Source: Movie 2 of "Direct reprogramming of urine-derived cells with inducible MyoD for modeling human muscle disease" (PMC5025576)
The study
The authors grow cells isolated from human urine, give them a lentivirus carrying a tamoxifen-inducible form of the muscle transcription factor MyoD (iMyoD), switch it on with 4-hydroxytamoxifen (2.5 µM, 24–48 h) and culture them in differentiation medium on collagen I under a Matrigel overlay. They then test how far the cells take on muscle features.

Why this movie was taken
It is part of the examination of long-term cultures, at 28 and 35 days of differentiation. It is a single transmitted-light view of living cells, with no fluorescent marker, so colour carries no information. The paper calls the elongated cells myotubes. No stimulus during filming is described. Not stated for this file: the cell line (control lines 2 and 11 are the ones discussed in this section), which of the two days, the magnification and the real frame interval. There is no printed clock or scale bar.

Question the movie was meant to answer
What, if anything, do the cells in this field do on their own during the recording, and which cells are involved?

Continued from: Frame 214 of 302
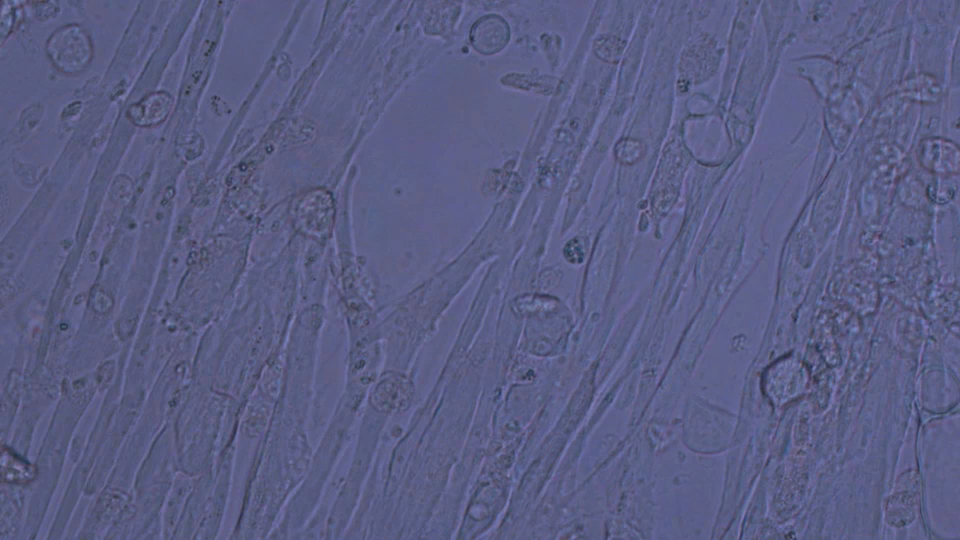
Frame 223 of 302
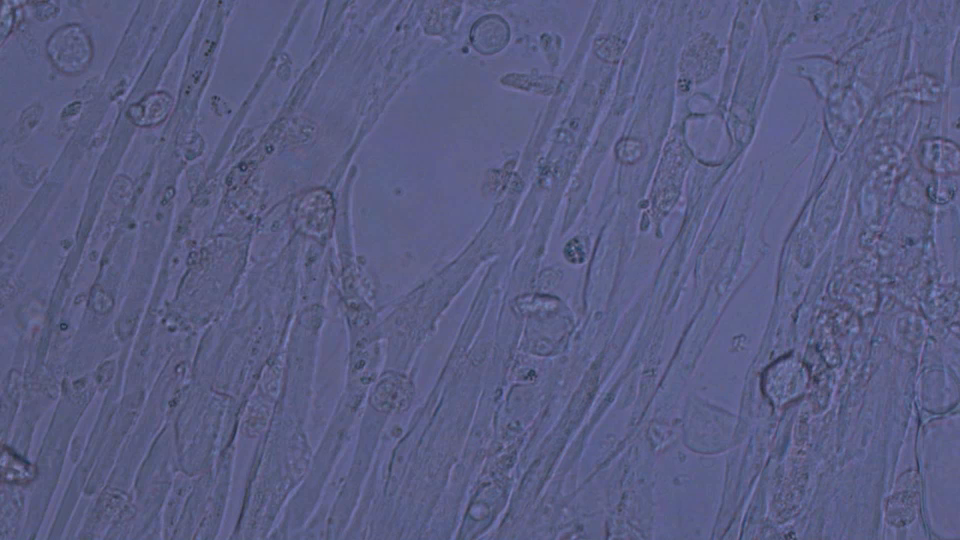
The bundle beside the vacuolated body holds its eighth pull and then relaxes. The cells stay fully displaced to about frame 217, start to let go at frame 218 and have recovered more than two thirds of the way by frame 223. The vacuolated body, the small bodies on the long cells beyond it and the large ring-shaped body farther along move back, away from the gap, and the sharp end of the spindle-shaped stretch softens. The broad cell, its forked junction and the round granular cell below it stay put, so neither drift nor a whole-field focus change can account for it.

The hold and the return again fit calcium staying raised briefly, then being pumped into the sarcoplasmic reticulum while stretched matrix and neighbours recoil. The plateau is short and similar in each cycle, which favours a single twitch over a fused, sustained contraction, although the true duration is unknown because the frame interval is not stated.

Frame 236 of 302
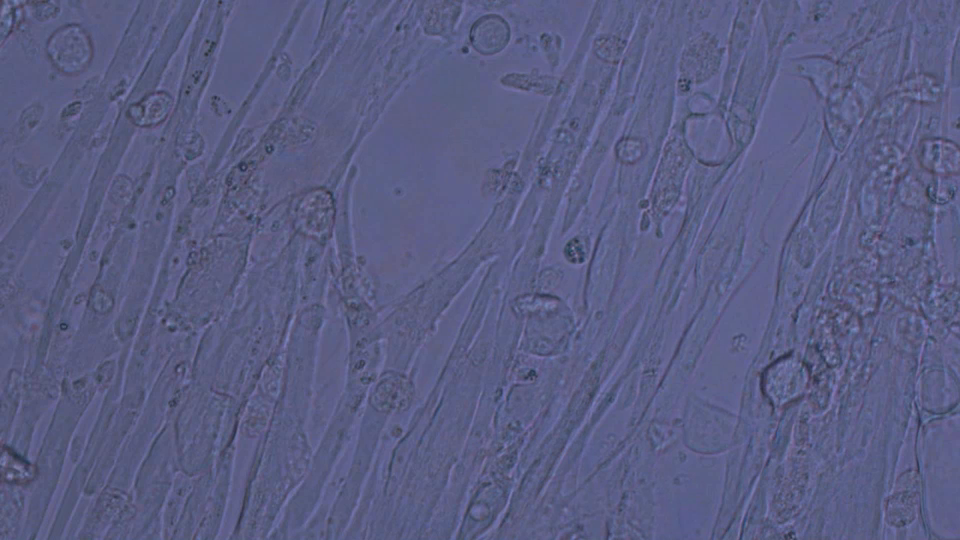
The myotubes are between twitches, and the bundle beside the vacuolated body only finishes the slow end of its eighth relaxation. The vacuolated body, the dark granular body and the ring-shaped body farther along settle with it and then hold their places. At the gap, the blunt process, its granular neighbour and the broad cell keep their contacts, with only faint variation in the cell-free background.

The bundle returns close to its earlier resting position after each cycle, so repeated contraction is not visibly tearing adhesions or leaving the cells shorter. In other cultures, large spontaneously contracting myotubes probably do detach over weeks (PMC5760720); the collagen and Matrigel overlay may help these stay attached, which is a guess. This pause belongs to the rhythm and says nothing new about the silent neighbours.

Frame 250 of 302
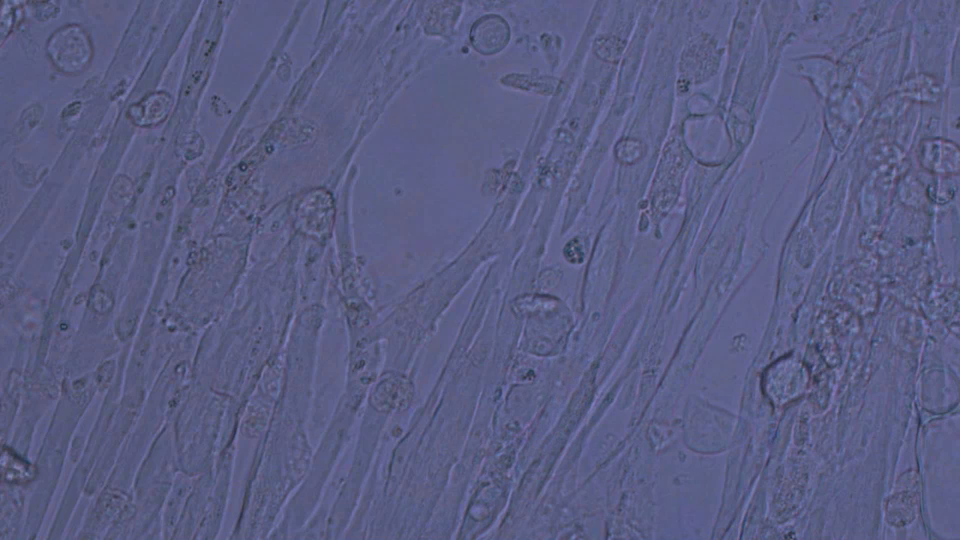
The bundle beside the vacuolated body rests and then twitches for the ninth time. The cells hold their resting position to frame 247, make a partial pull at frames 248–249 and reach nearly full displacement at frame 250. The vacuolated body and the large ring-shaped body farther along shift slightly nearer the gap, and the end of the spindle-shaped stretch again looks darker and better defined. The broad cell, its forked junction and the round granular cell below it stay put.

The onset comes about 37 frames after the previous one, so the pauses remain longer than in the first half of the recording. A slower return to threshold, for example from cooling on the microscope, emptier calcium stores or fatigue, could do this, but the size of the pull has not clearly fallen, which argues against strong fatigue. Striations, calcium release and the trigger are not visible here and remain inferences.

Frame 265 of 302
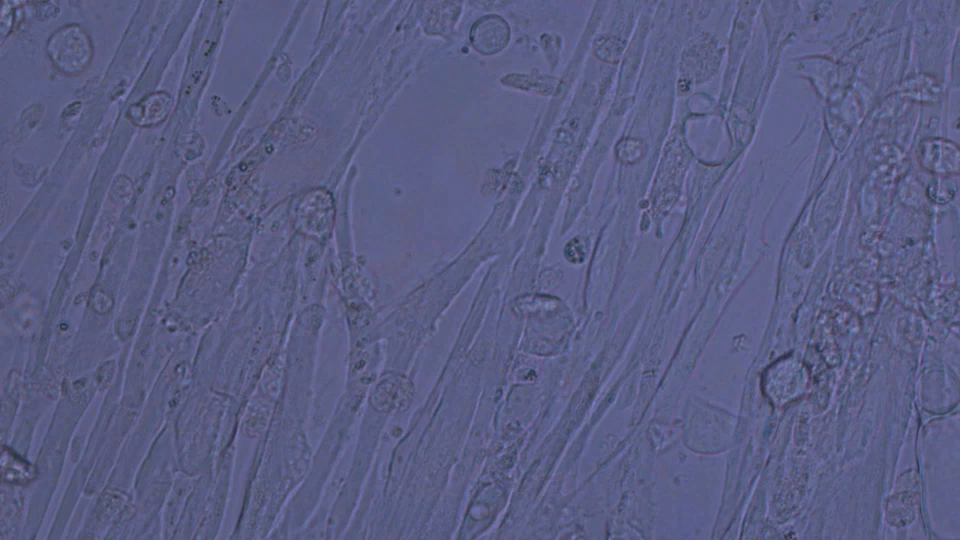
The bundle beside the vacuolated body completes its ninth twitch. The cells stay shortened until about frame 258, slip halfway back at frame 259 and are close to rest by frame 265. The vacuolated body, the ring-shaped body and the small forked body between the long cells end farther from the gap, and the spindle-shaped stretch loses its sharp end. The broad cell, its forked junction and the round granular cell below it stay in place.

The movement is small beside a cell's width, but it is far larger than any change in the cells around the gap, and it repeats in the same place with the same size. Spontaneous contraction of one or a few myotubes, with neighbours and debris dragged passively, explains all of this; crawling, creep and drift do not. The hold is slightly longer than in most earlier cycles, perhaps because calcium is cleared more slowly, though coarse sampling makes that uncertain.

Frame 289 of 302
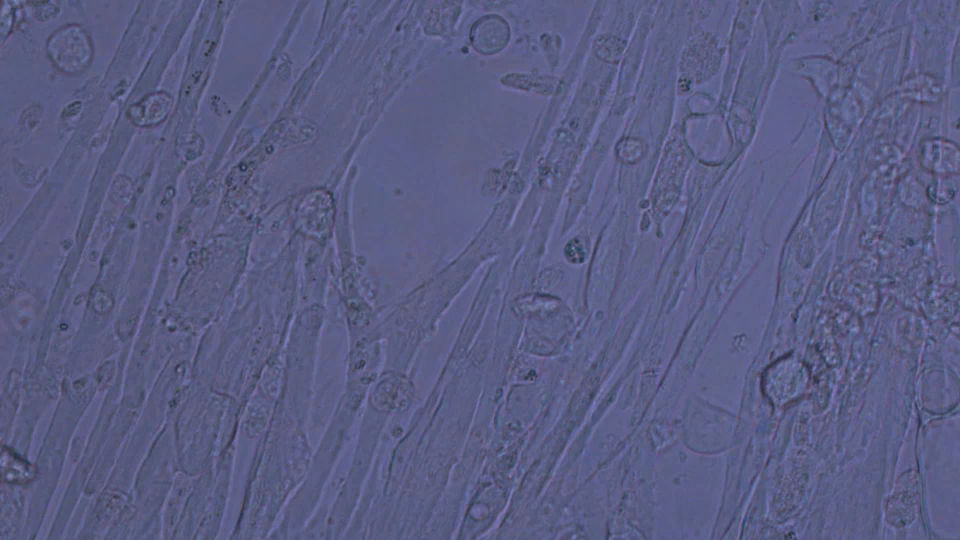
The myotubes are between twitches, in the longest pause of the recording so far. The bundle beside the vacuolated body finishes its slow relaxation and settles by about frame 284. The vacuolated body, the dark granular body and the ring-shaped body farther along settle with the long cells and then keep their places. Around the gap, the blunt process, the rounded granular cell and the thin strand passing it hold their contacts, so this side of the sheet stays passive and anchored.

The lengthening pause shows that the rhythm is not locked to a fixed clock, as expected of intrinsic firing without a nerve or imposed pacing. The cells probably use this time to refill calcium stores and approach threshold again. With nine pulls already seen, quiet here reads as a pause, and it gives no reason to doubt that the bundle contracts.

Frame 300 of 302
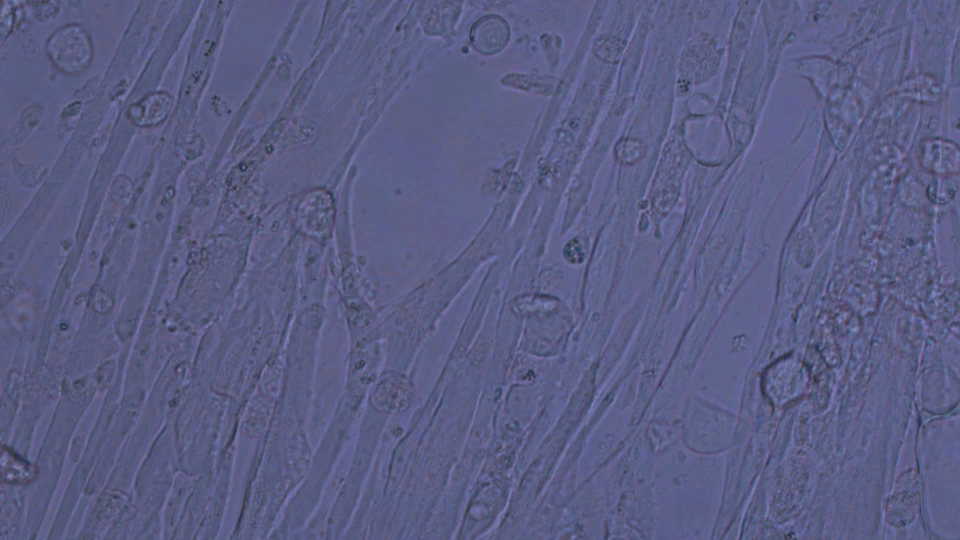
The bundle beside the vacuolated body twitches for the tenth time. It is quiet through frame 292, jumps at frame 293, reaches full displacement at frame 295 and begins to ease slightly by frame 300. The vacuolated body, the small forked body and the ring-shaped body farther along shift nearer the gap, and the end of the spindle-shaped stretch sharpens again. The broad cell, its forked junction and the round granular cell stay put.

This onset follows the longest gap, about 43 frames, and the pull is if anything slightly larger than before. A longer rest could allow fuller calcium stores and so a stronger release, which is a guess from one cycle. The step-like onset fits a myotube firing abruptly, with calcium letting myosin shorten it while attached neighbours are dragged. Sarcomeres and calcium release remain inferred, and most of the sheet never visibly contracts.

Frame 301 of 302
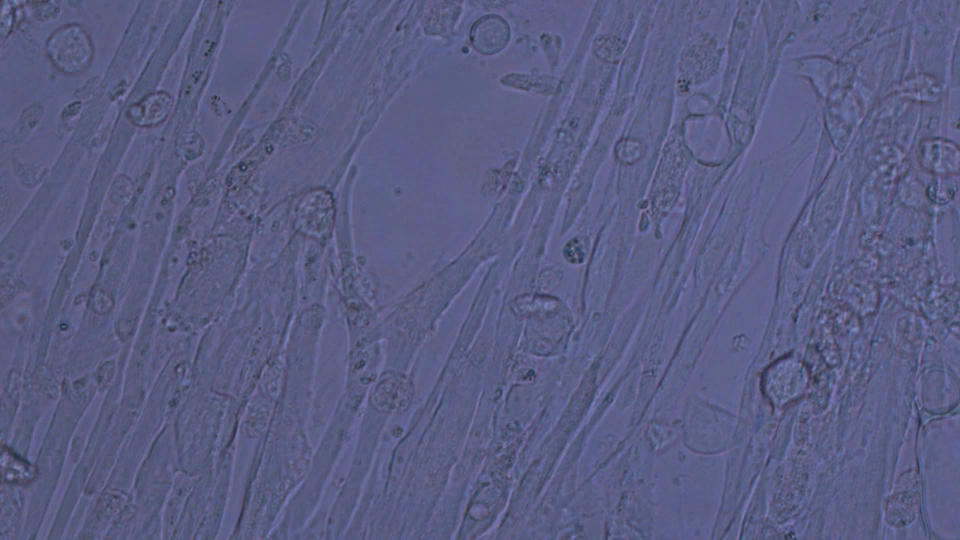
The bundle beside the vacuolated body is relaxing from its tenth pull. Over this single frame step its cells give back roughly a tenth to a fifth of their displacement, and the vacuolated body, the small forked body, the dark granular body and the ring-shaped body all edge back with them. The broad cell at the gap stays still. Calcium is probably falling and myosin letting go of actin, as at the same point in earlier cycles.

The recording all but ends with this relaxation under way, so the last cycle is incomplete. The overall reading is rhythmic, spontaneous twitching of one or a few myotubes in one bundle, with attached neighbours and debris moved passively and the rest of the sheet at rest. Working sarcomeres and calcium-dependent coupling would explain it, but neither is directly visible here.

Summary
IMyoD can make urine-derived cells build muscle machinery in which calcium release lets actin and myosin shorten the cell and calcium reuptake lets it relax. Here, long cells form an aligned, anchored sheet with no visible crawling or detachment.

One bundle, beside the vacuolated body, twitches rhythmically through the whole recording. A pull is already under way at frame 1, and nine more begin near frames 25, 53, 87, 117, 143, 177, 213, 250 and 293. The first nine relax fully enough to show a complete return; the tenth is just easing at 301. Each pull rises within about four frames, holds briefly and recovers more slowly. Successive onsets lie 26–43 frames apart, longer in the second half. Frame numbers give no real durations.

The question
The movie answers it: one or a few myotubes in this bundle contract spontaneously and repeatedly, without a described stimulus, and drag attached neighbours and debris. The rest of the sheet shows no contraction of its own.

The pulls are small, at most about a fifth of a myotube's width, but nearly equal in size and always in the same cells. The broad cell and the granular cells at the gap stay still, which argues against drift, whole-field focus change and vibration; the fast onset and slower return argue against creep. The companion movie, labelled as spontaneous myotube twitching, shows the same kind of repeated, step-like pull. The movie does not show sarcomeres, calcium release or the trigger.

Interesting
1. Activity is confined to one bundle. Its myotubes may be more mature or have received more iMyoD; silent neighbours may be unexcited or unconverted. Urine-derived cells given MYOD1 are known to be mixed, with some never forming myotubes (PMC10822841). The locality is well supported, its cause a guess. Calcium imaging with electrical stimulation, then staining the same cells for MyoD, myosin heavy chain and α-actinin, would test it.

2. The rhythm is roughly regular, with pulls of near-constant size, as expected of all-or-none firing. Rat myotubes fire spontaneous action potentials as they contract (PMC5095645), and human stem-cell-derived myotubes show spontaneous calcium transients (PMC5760720), whereas primary human myotubes without nerves typically do not contract on their own (PMC7909653). Confidence is high for the rhythm, low for its source. Timed voltage or calcium imaging with tetrodotoxin, ryanodine or a myosin inhibitor could separate membrane from store pacing.

3. Movement is greatest beside the vacuolated body, falls to about a third at the ring-shaped body and is absent at the broad cell, so force seems to run along the bundle and die away quickly across it. Confidence is high for the pattern, low for the mechanism. Traction-force microscopy with embedded beads, or cutting a neighbouring attachment with a laser, would test it.

